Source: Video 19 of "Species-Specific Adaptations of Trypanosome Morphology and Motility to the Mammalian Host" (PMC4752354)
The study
The authors compare how four livestock parasites, Trypanosoma vivax, T. brucei, T. evansi and T. congolense, swim in host blood, in media of different viscosity and between micropillars. They use high-speed microscopy of live cells. Each cell has one flagellum, attached along the cell body; its tip is at the anterior end and its base, at the flagellar pocket, is towards the posterior end. Cells are classed as persistent, intermediate or tumbling swimmers.

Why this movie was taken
It belongs to the part on how the physical surroundings affect swimming. It shows live T. evansi in the presence of mouse blood cells, in a single panel of greyscale transmitted light with no fluorescent marker. The strain is not stated for this movie (the study used KETRI 2479 and KETRI 4009), and no added methylcellulose is mentioned. Videos in the study were recorded at 500 frames per second; the playback rate and the interval between these frames are not given. No clock or scale bar is visible.

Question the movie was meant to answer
How do T. evansi cells move among blood cells, in which direction, and how steadily?

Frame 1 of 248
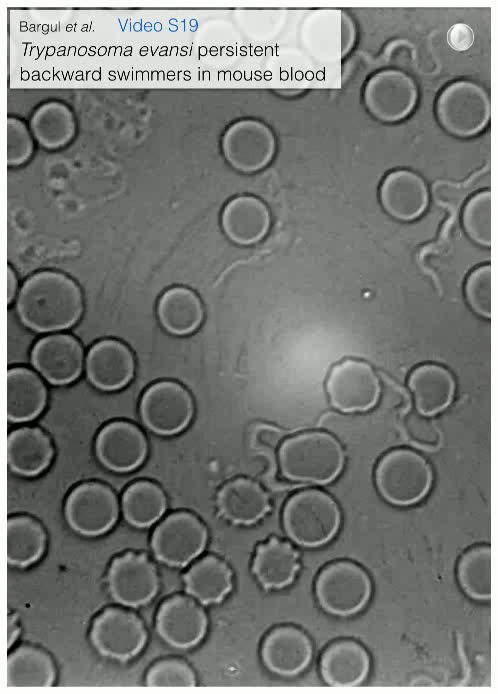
Slender Trypanosoma evansi cells are threading through mouse blood, each driven by a single flagellum attached along its body. In the closely related T. brucei, waves of bending normally start at the flagellar tip and run toward the base, pulling the cell forward with its anterior end leading. Waves that start at the base can reverse this and drive the posterior end first. Because the flagellum is tied to an elastic, microtubule-lined body, each beat bends the whole cell. Red cells crowd the fluid and give these bends something to push against, but they can also trap the parasite or deflect it. The movie tests which end leads and how steadily; its title card already calls these cells persistent backward swimmers, which a single frame cannot confirm.

At this moment several trypanosomes are strongly bent, consistent with active beating. One curls around an oval red cell, its body following the cell's margin, and others wind between neighbouring red cells. The oval red cell is probably being squeezed by the parasite or its neighbours, since most others are round. Several red cells are crenated, probably from the preparation rather than the parasites. Anterior and posterior ends cannot yet be assigned with confidence.

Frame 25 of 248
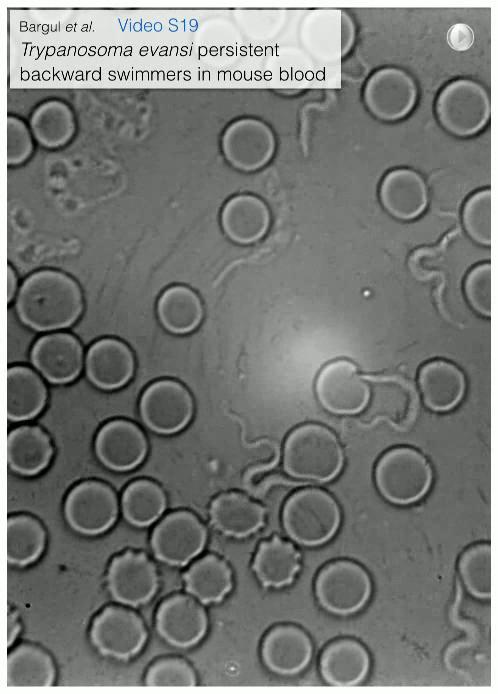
The trypanosomes are pushing against red cells with real force, and two of them now show which end is which. In each, one end is thick and blunt, probably the posterior, and the other tapers to a thin, whip-like end, probably the anterior flagellar tip.

One parasite drives its thick end into a neighbouring red cell, which gains a sharp notch and shifts away, while its thin end sweeps round behind. The other keeps its thick end wedged between two red cells. A bend in its thinner part sharpens into a tall hairpin, runs outward and opens at the tip, freeing the thin end from the oval cell. That red cell then rounds up, supporting the idea that the parasite was squeezing it elastically, and a bend of the same parasite dents a crenated cell.

The hairpin's outward run is a first sign of a wave travelling from base to tip, which fits posterior-first thrust at these contacts. These two cells are largely held in place. A parasite near the top has travelled past a red cell into open fluid, and one at the lower right has entered and reached a red cell, both thick end first.

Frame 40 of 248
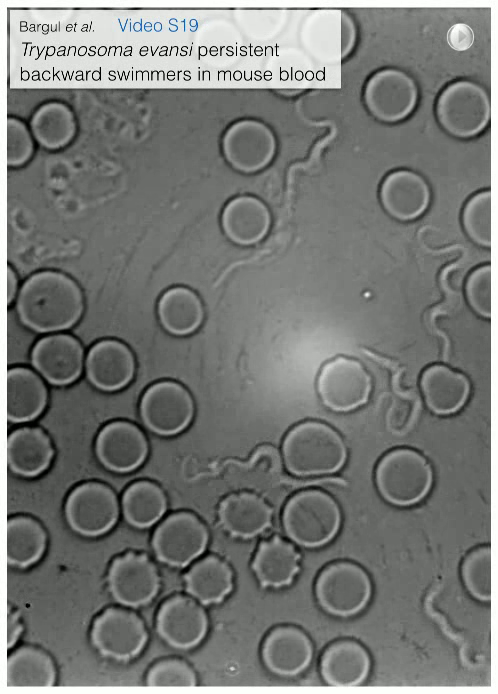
The wedged trypanosome is now pushing through the gap thick end first. Its probable posterior end slides between the two red cells and emerges on the far side, while the thin flagellar end throws loops behind it. The upper red cell flattens against the passing body, a yielding surface that the bends can probably push against. A bend that starts beside the oval cell runs out along the thin end and unrolls at its tip, and another then forms beside the gap. If the thick end is posterior, this is a base-to-tip wave, the expected drive for backward swimming.

Two other parasites support the same direction: the one near the top and the one at the right both advance with a thin, curled end trailing. The right-hand cell's leading end reaches a red cell, which becomes notched there. The lower-right parasite buckles against the red cell it had reached and draws away. The parasite that earlier notched a red cell has pulled free and folds up nearby without clear progress. Its red cell loses the notch, showing elastic recovery, but keeps a scalloped margin whose cause is uncertain.

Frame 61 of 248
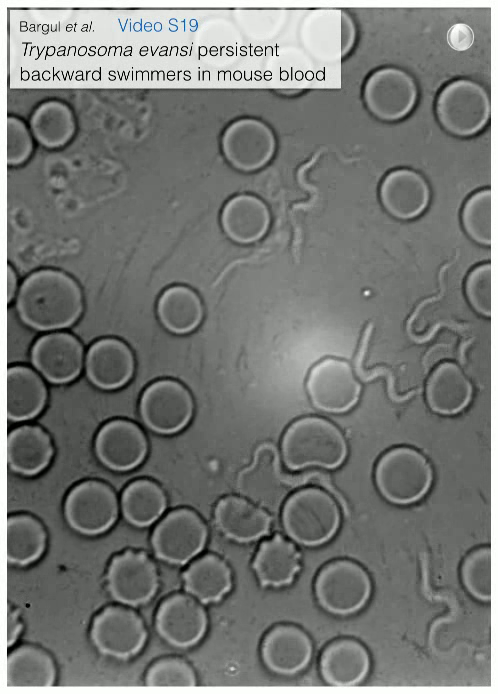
The wedged trypanosome is still working backward through the gap, its thick, probable posterior end now curving around the far side of the lower red cell as its thin end draws closer. One body bend presses into the upper red cell, whose flattened face becomes concave, so the cell yields while probably giving the parasite purchase. A loop beside the gap travels out to the thin end before the next one forms near its starting place. This repeats the earlier wave, so base-to-tip beating is now a train of bends rather than a single event.

The parasite in open fluid near the top keeps advancing with its thin end trailing, and the one at the lower right recovers from its collision and again moves thick end first. Obstacles break this steadiness: the folded parasite has straightened its thick end but only levers against the scalloped red cell, shifting it slightly, while the right-hand parasite buckles against its red cell, which becomes oval. Backward drive thus seems shared, but progress depends on local crowding.

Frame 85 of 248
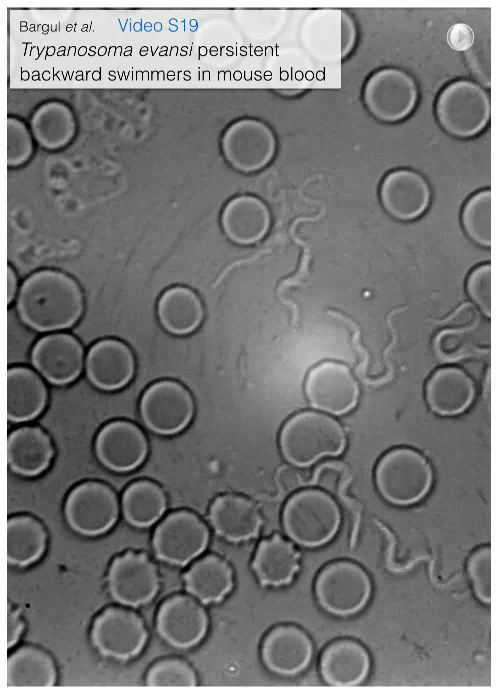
Backward drive is now carrying the wedged trypanosome most of the way through. Its blunt, probable posterior end extends beyond the lower red cell, while its thin end trails behind and brushes a crenated cell, denting it only briefly. The hollow in the upper red cell shifts toward the exit along with the body bend, so the membrane yields locally as the parasite pushes past.

The open-fluid parasite shows the mechanism most plainly. Bends form near its thick end and stay almost fixed in the fluid while the body slides through them, so along the body they move toward the thin end. This is a base-to-tip wave with little slip, and it carries the thick end forward by roughly half a red-cell diameter per beat. No red cell touches the parasite here, so the drive does not need continuous contact.

Two neighbours also keep the thick end leading: the lower-right parasite and the right-hand one, which has slipped around its red cell so that its thick end reaches the edge of view. That red cell rounds up once released, so buckling was a delay, not a reversal. The folded parasite pivots beside the scalloped cell, its thin end swinging over into a hairpin as its thick end edges away.

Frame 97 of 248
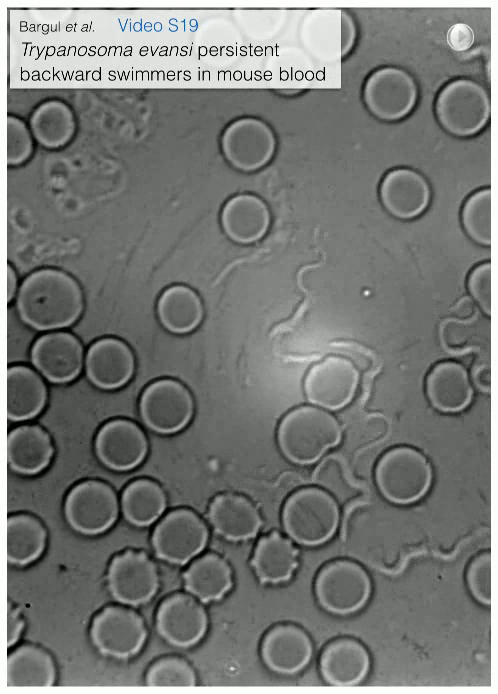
The formerly folded parasite now gives clear support for base-to-tip waves. Its hairpin bend moves outward along the body, shrinking to a small hook at the thin, probable anterior end, which sweeps round to trail beside the scalloped red cell. Such a wave should push the cell backward, yet its thick end mainly swings against that red cell, so here the beat seems to go more into unfolding than travel.

The open-fluid parasite keeps its thick end leading until it meets the same red cell, then bends sharply along its margin: an obstacle deflects it without reversing it. The wedged parasite reaches outward, then its thick end draws back against the lower red cell, leaving little net gain. The hollow in the upper red cell narrows as the body bend shifts, consistent with elastic recovery. The lower-right parasite straightens, bringing its thick end to another red cell. The right-hand one stays looped at the edge, its thicker part folding into a hairpin beside its red cell. A further parasite pushes in near the top right with a blunt end foremost.

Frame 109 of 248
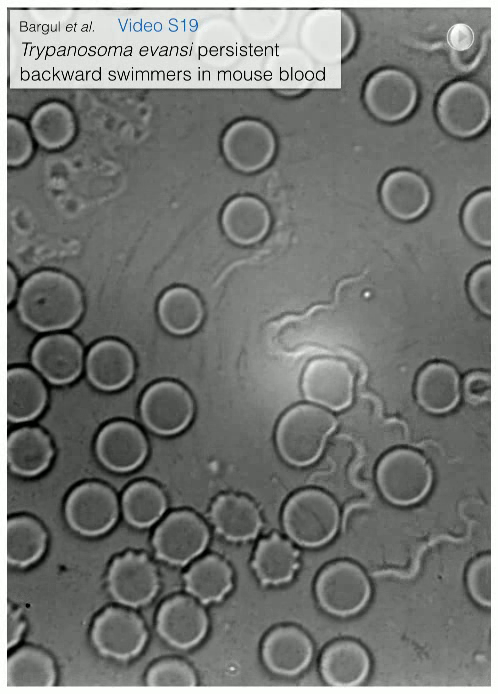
The parasites keep the thick end leading, but red cells are turning drive into stalled bending. The right-hand trypanosome draws its thin end out past the edge of view, while its thicker part stays in view as a hairpin pressed against its red cell, whose side becomes flattened and then hollow. It is therefore held up there rather than gone. The wedged parasite's thick end hardly moves beside the lower red cell, yet its thin end is drawn into the gap and folds into loops behind it. Its body is therefore bunching up more than the whole cell is advancing. The hollow in the upper red cell persists and shifts toward the exit with the pressing bend.

The formerly folded parasite unfurls its thin end across the next red cell while its thick end tips away from the scalloped cell, then swings back. The open-fluid parasite stays sharply bent there, its thin end whipping sideways, while the lower-right one pushes against a red cell that barely moves as its thin end curls in. Steady direction thus does not guarantee steady progress. The parasite near the top right works further in, still blunt end first, with its other end not yet in view.

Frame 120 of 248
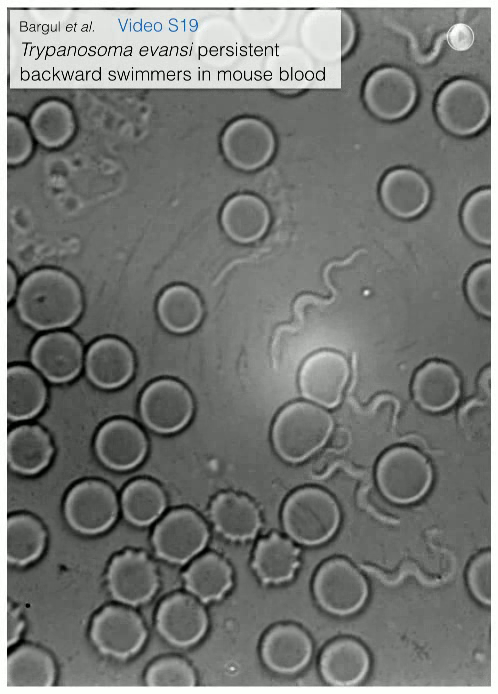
Base-to-tip bending continues in parasites that make little headway. The lower-right trypanosome shows it best: a bend grows sharper, shifts from the thick body toward the thin, probable anterior end, and another follows nearer the thick end. The red cell at its thick end flattens at the contact, consistent with posterior-directed thrust, but hardly moves aside.

The wedged parasite's thick end comes free of the lower red cell and swings toward the neighbouring one while its midbody stays folded. The upper red cell's deep hollow opens into a shallow flat face, probably elastic recovery as pressure eases. The open-fluid parasite also swings its thick end off the scalloped red cell and points it down the other side, reorienting without reversing. The formerly folded cell keeps undulating nearly in place.

The right-hand parasite's hairpin opens at the edge, its red cell rounds up, and a blunt end swings down beside that cell. Near the top right, the newcomer's thin end comes into view behind its thick leading end, so this is another posterior-first swimmer.

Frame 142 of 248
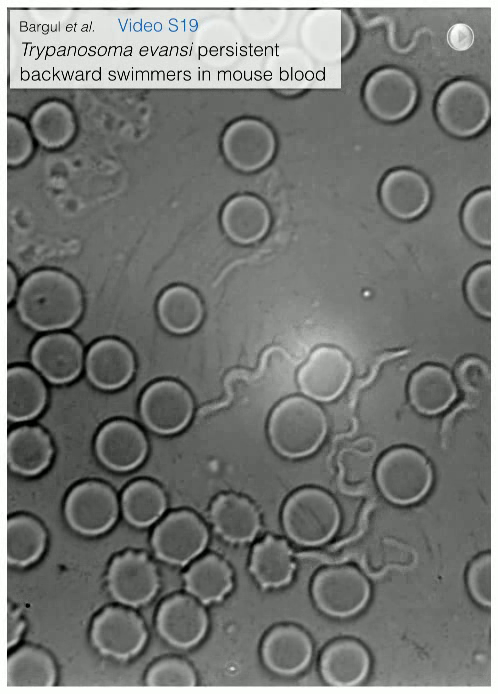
Steady posterior-first drive now becomes real travel wherever a trypanosome finds an open path. The open-fluid parasite turns away from the scalloped red cell and crosses clear fluid, its thick, probable posterior end reaching the next red cell while the thin end undulates behind. The parasite near the top also crosses open fluid thick end first, its thin end whipping behind. The lower-right parasite is no longer stalled: its thick end slides over the red cell it had flattened, through a narrow gap, to a crenated cell beyond. The red cell rounds up on release, then flattens again as the body passes along it, so obstruction had held up the parasite without reversing it.

The wedged parasite swings its thick end round into the same gap, and the upper red cell regains a round outline within part of this interval, showing fast elastic recovery. The formerly folded parasite also makes headway, straightening as its thick end moves away from the scalloped cell. Its thin end overlaps the wedged parasite's, so whether they hinder each other is unclear. At the edge, the right-hand parasite stretches its thick end down past its red cell. Red cells thus steer and delay these swimmers, while the leading end stays the same.

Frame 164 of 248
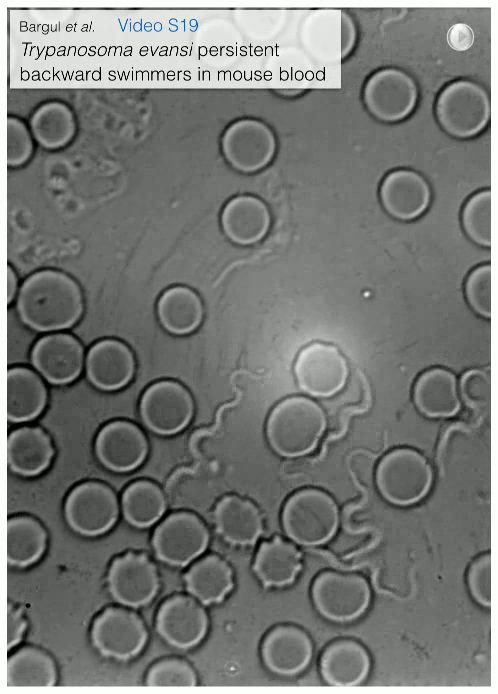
The trypanosomes still drive thick end first, but obstacles decide whether a beat becomes travel, steering or folding. The open-fluid parasite turns along the red cell it had reached and advances into the cluster beyond, its thin end trailing in a regular wave train: deflected, not reversed. The lower-right parasite's thick end stalls at the crenated cell while bends run out along its thin end, and its body presses a hollow into the red cell below. The wedged parasite probes the same gap, then its thick end draws back slightly as its body folds beside the upper red cell. This small retreat probably reflects bending recoil rather than reversed waves.

The formerly folded parasite's thick end swings back toward the scalloped cell, so its earlier headway did not last; its midbody flattens the adjoining red cell. The right-hand parasite, held at the edge since it rounded its red cell, now pushes back inward, indenting that cell with its bends while its thick end reaches the large red cell beyond. It has changed heading by folding round its obstacle, with the same end still in front.

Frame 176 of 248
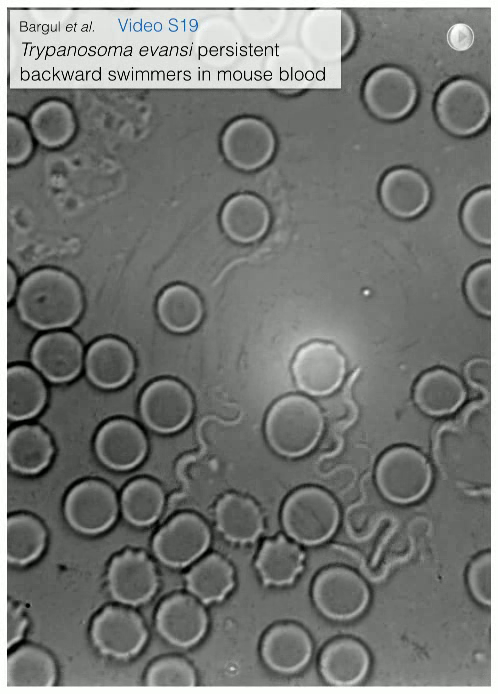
The trypanosomes keep beating, but in the dense cluster thrust goes mainly into deforming cells and folding bodies. The open-fluid parasite presses its thick, probable posterior end between two red cells, and one gains a dent that widens into a flattened, bean-like face. Its thin end draws closer behind, so the body is shortening into bends as much as advancing.

The lower-right parasite's thick end backs away from the crenated cell by roughly half a red-cell width while its body folds sharply. Because the body shortens rather than the thin end taking the lead, this is probably recoil, not reversed swimming. The wedged parasite's thick part seems to nest in that fold, so the two may hinder each other, though overlapping outlines make this uncertain. The red cell below loses its hollow as pressure eases.

The formerly folded parasite swings its thick end out and partly back while its thin end undulates, again without clear travel; its neighbouring red cell also rounds up. The right-hand parasite likewise stalls, and another parasite's end appears at that edge.

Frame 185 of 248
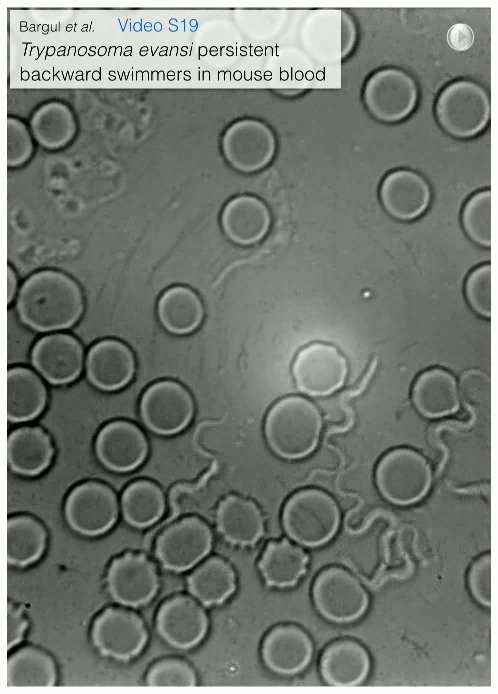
Posterior-first drive now gains ground in the tight cluster. The open-fluid parasite slides its thick, probable posterior end deeper into the slit between two red cells while its thin end is pulled after it. As it advances, an arched bend near its midbody moves out along the thin end, leaving the body behind it straighter. This is one of the clearer cases of a base-to-tip wave coinciding with thick-end-first travel. The red cell alongside stays oval, flattened where the body passes, so the slit probably opens by deforming its neighbours.

Elsewhere the same beating mostly folds bodies. The lower-right and wedged parasites remain entangled; their hairpin crumples into tighter bends, and the red cell below is flattened again at the contact. The formerly folded parasite swings its thick end toward the scalloped cell and then away, as its body bends press the larger red cell beside it. The right-hand parasite edges inward thick end first, flattening one red cell with a body bend. None visibly switches its leading end.

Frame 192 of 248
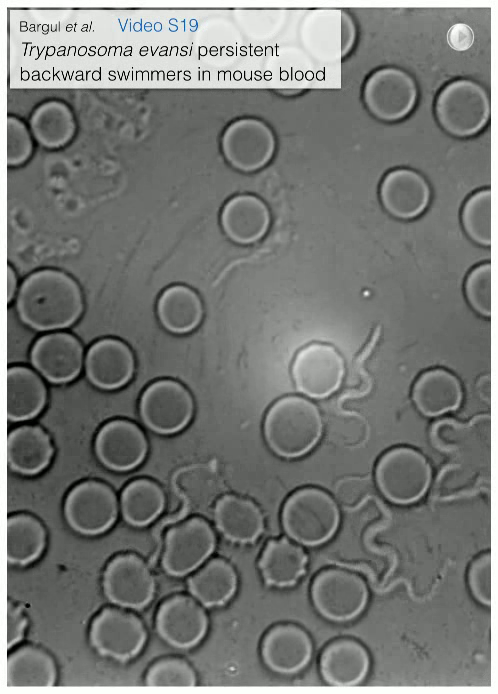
Posterior-first drive turns into net travel again for several trypanosomes as their folded bodies extend. The open-fluid parasite threads further into its slit: its thick part slips down between the oval red cell and the crenated cell while its thin end, which had reached well outside, is drawn in behind. The oval cell buckles into a bean shape against the passing body. The crenated cell shifts slightly aside and its margin becomes smoother, while untouched crenated cells nearby stay spiky. A general change in focus or medium is therefore unlikely, and the parasite's push is probably stretching or reshaping the membrane.

The formerly folded parasite also gains ground at last. Its thick end swings toward the scalloped cell and back out, finishing about half a red-cell width farther on with its thin end pulled after it. A bend briefly flattens the large red cell, which then rounds up.

The lower-right and wedged parasites' hairpin opens. A thicker end, probably the lower-right parasite's, slides back over the lower red cell toward the crenated one, supporting recoil rather than reversal earlier. At the right edge, overlapping bodies obscure direction.

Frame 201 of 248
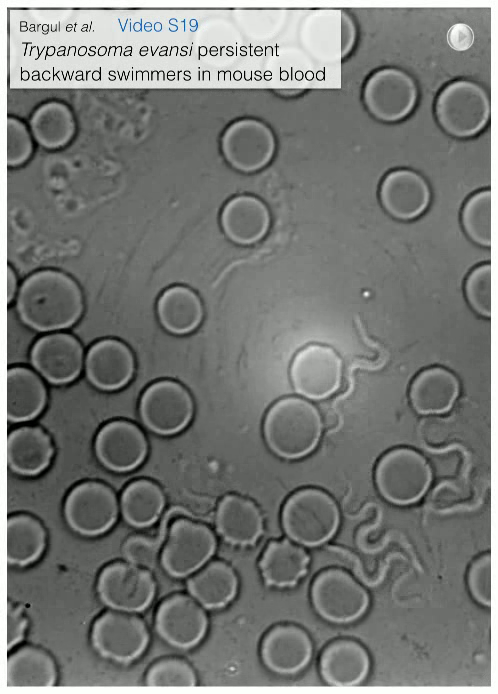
The open-fluid parasite has pushed its thick, probable posterior end right through the slit, so persistent posterior-first drive can get these cells past closely packed red cells. The emerging end turns onto the crenated cell, which gains a deep notch where it presses. The parasite then throws a loop into the small space beside that cell. Its thin end keeps undulating outside the slit, then folds down close to the oval cell, whose dented face shifts with the bends pressing on it. The leading end is thus steered by each contact without giving up its lead.

The wedged parasite at last works its thick end clear of its neighbour: the blunt end slides out of the shared fold and swings into open fluid on the side away from the gap, with S-bends and the thin end behind it. The lower-right parasite's thick end stays by the other crenated cell as bends gather behind it and hollow the red cell below. The formerly folded parasite gains only slightly: its thick end swings back toward the scalloped cell while its thin end whips outward, then curls against the large red cell. At the right edge, a body winds up to a red cell and flattens its lower side, but overlap still hides which end leads.

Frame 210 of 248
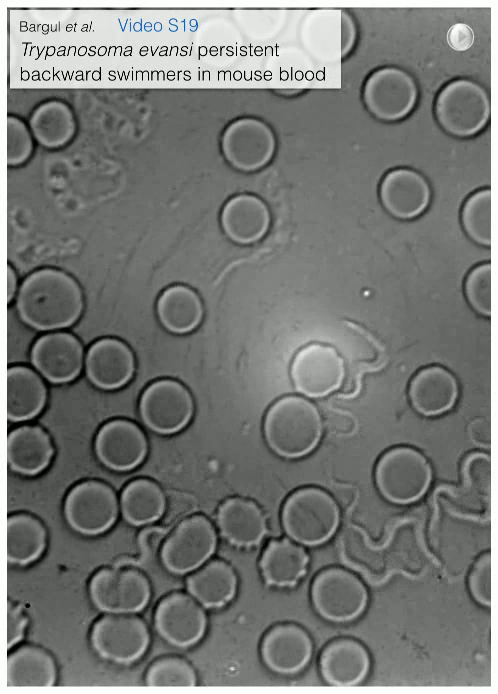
The open-fluid parasite keeps forcing its way out of the slit posterior first, but the cells around it are holding its gain small. Its loop beyond the slit tightens into an S-bend, and more of its thicker part comes to lie along the top of the notched crenated cell, whose outline becomes almost two-lobed. Its thin end whips from side to side and is drawn closer to the slit. Dents in the oval cell recur, first near the thin end and then on the thick-end side. This fits successive bends passing through, each followed by elastic recovery.

The wedged and lower-right parasites spread apart. The wedged one advances by nearly half a red-cell diameter into open fluid, thick end first. The lower-right one's thick end withdraws from beside the other crenated cell and swings up toward the large red cell above, and the cell below rounds up. That is lost ground, probably through bending rather than a reversed beat, since its thin end still trails. At the right edge, a thin loop peels away from its red cell, which also rounds up, as the body shifts outward. The formerly folded parasite shows a thicker end toward open fluid and a faint, looping thin end, but barely travels.

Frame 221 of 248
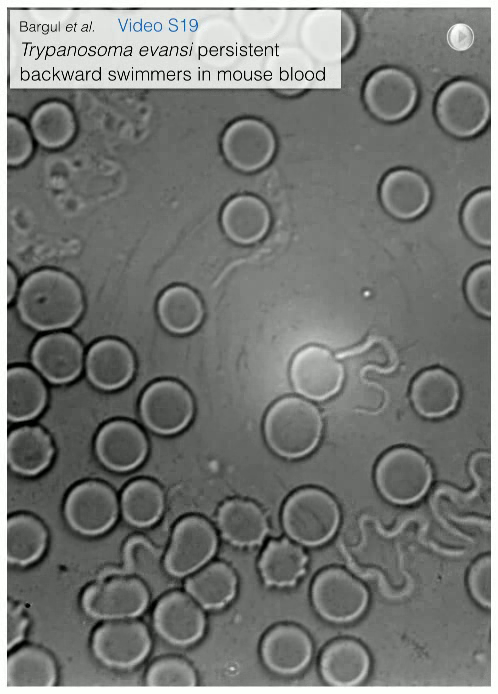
The open-fluid parasite converts a clear base-to-tip wave into a little more posterior-first travel. A loop forms in its thicker part beside the notched red cell, then moves up the body toward the slit as a tall arch, while the probable posterior end comes to lie farther along the top of that cell. The deep notch opens into a broad, flattened face as the contact shifts, again suggesting elastic recovery. The oval red cell's dent comes and goes with the passing bends and ends deep on the side facing the arch, while the thin end whips outside the slit and is drawn closer.

The wedged parasite keeps crossing open fluid thick end first, gaining about another half red-cell diameter toward the bodies at the edge, its thin end looping behind. The lower-right parasite makes no such gain: its thick end pivots upright beside the large red cell as one of its bends flattens the cell below. The formerly folded parasite swings its thick end from open fluid back onto the scalloped red cell. That cell is briefly dented by a body bend, then rounds up, and the parasite's thin end curls freely without clear travel.

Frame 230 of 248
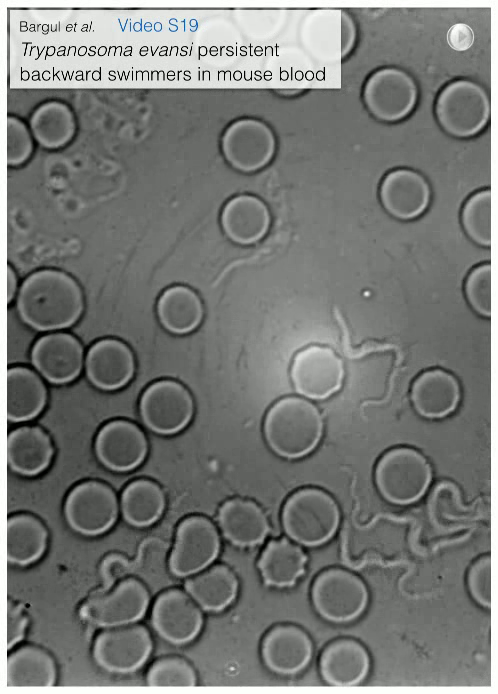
Base-to-tip bending drives the open-fluid parasite farther posterior first, now around the far side of the notched crenated cell. The tall arch moves away along the body and flattens out toward the thin end, while a fresh loop forms nearer the thick part. Meanwhile the probable posterior end slides over that red cell's outer edge and starts to turn down its side, leaving the cell bean-shaped beneath the pressing body. The oval red cell loses its dent, then is indented again as the thin part of the body swings back against it, so its membrane recovers between successive bends.

The formerly folded parasite lays its thick end across the scalloped red cell, then swings it out into open fluid as the loop behind it opens. The released cell looks scalloped again. This is another pivot, with little net travel. The wedged parasite slows as it meets the bodies at the edge: its thick end only edges on and tilts upward, and its faint thin end loops up between the two large red cells. The lower-right parasite holds its thick end upright beside the large red cell while bends run out along its thin end, and the cell below is dented before rounding up.

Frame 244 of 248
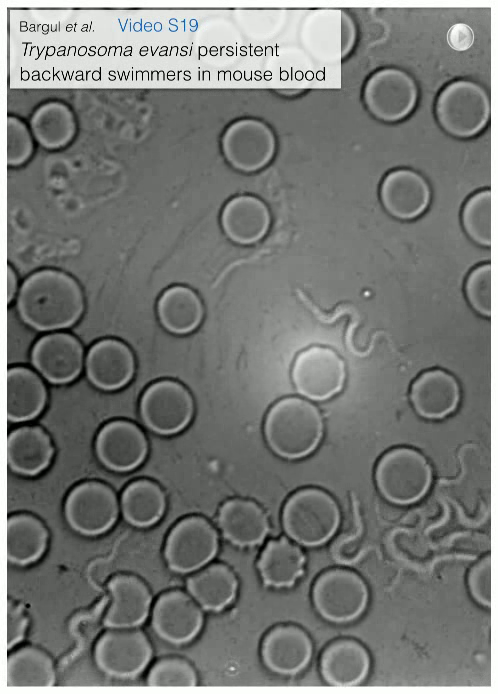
The open-fluid parasite finally turns sustained posterior-first drive into clear travel. Its thick, probable posterior end slides quickly down the outer side of the bean-shaped red cell, then bends toward the next cell beyond. Loops in the body behind it shift toward the thin end, which is pulled off the oval red cell and trails freely. That matches base-to-tip waves pushing the cell backward. The oval cell stays smoothly rounded once released, while the bean-shaped cell's hollow moves from its top to its outer side, following the body contact.

The formerly folded parasite also gains ground: its thick end moves away from the scalloped red cell into open fluid, and its thin end is drawn after it, so this is more than another pivot.

The lower-right parasite edges its thick end up past the large red cell, its body looping behind and its thin end trailing. The wedged parasite merges with the tangle at the edge. A thick end that is probably its own reaches a red cell there, but crossing bodies make this uncertain. Near the top a thin, looping flagellar end appears, with its cell body and direction hidden. No traceable cell has reversed.

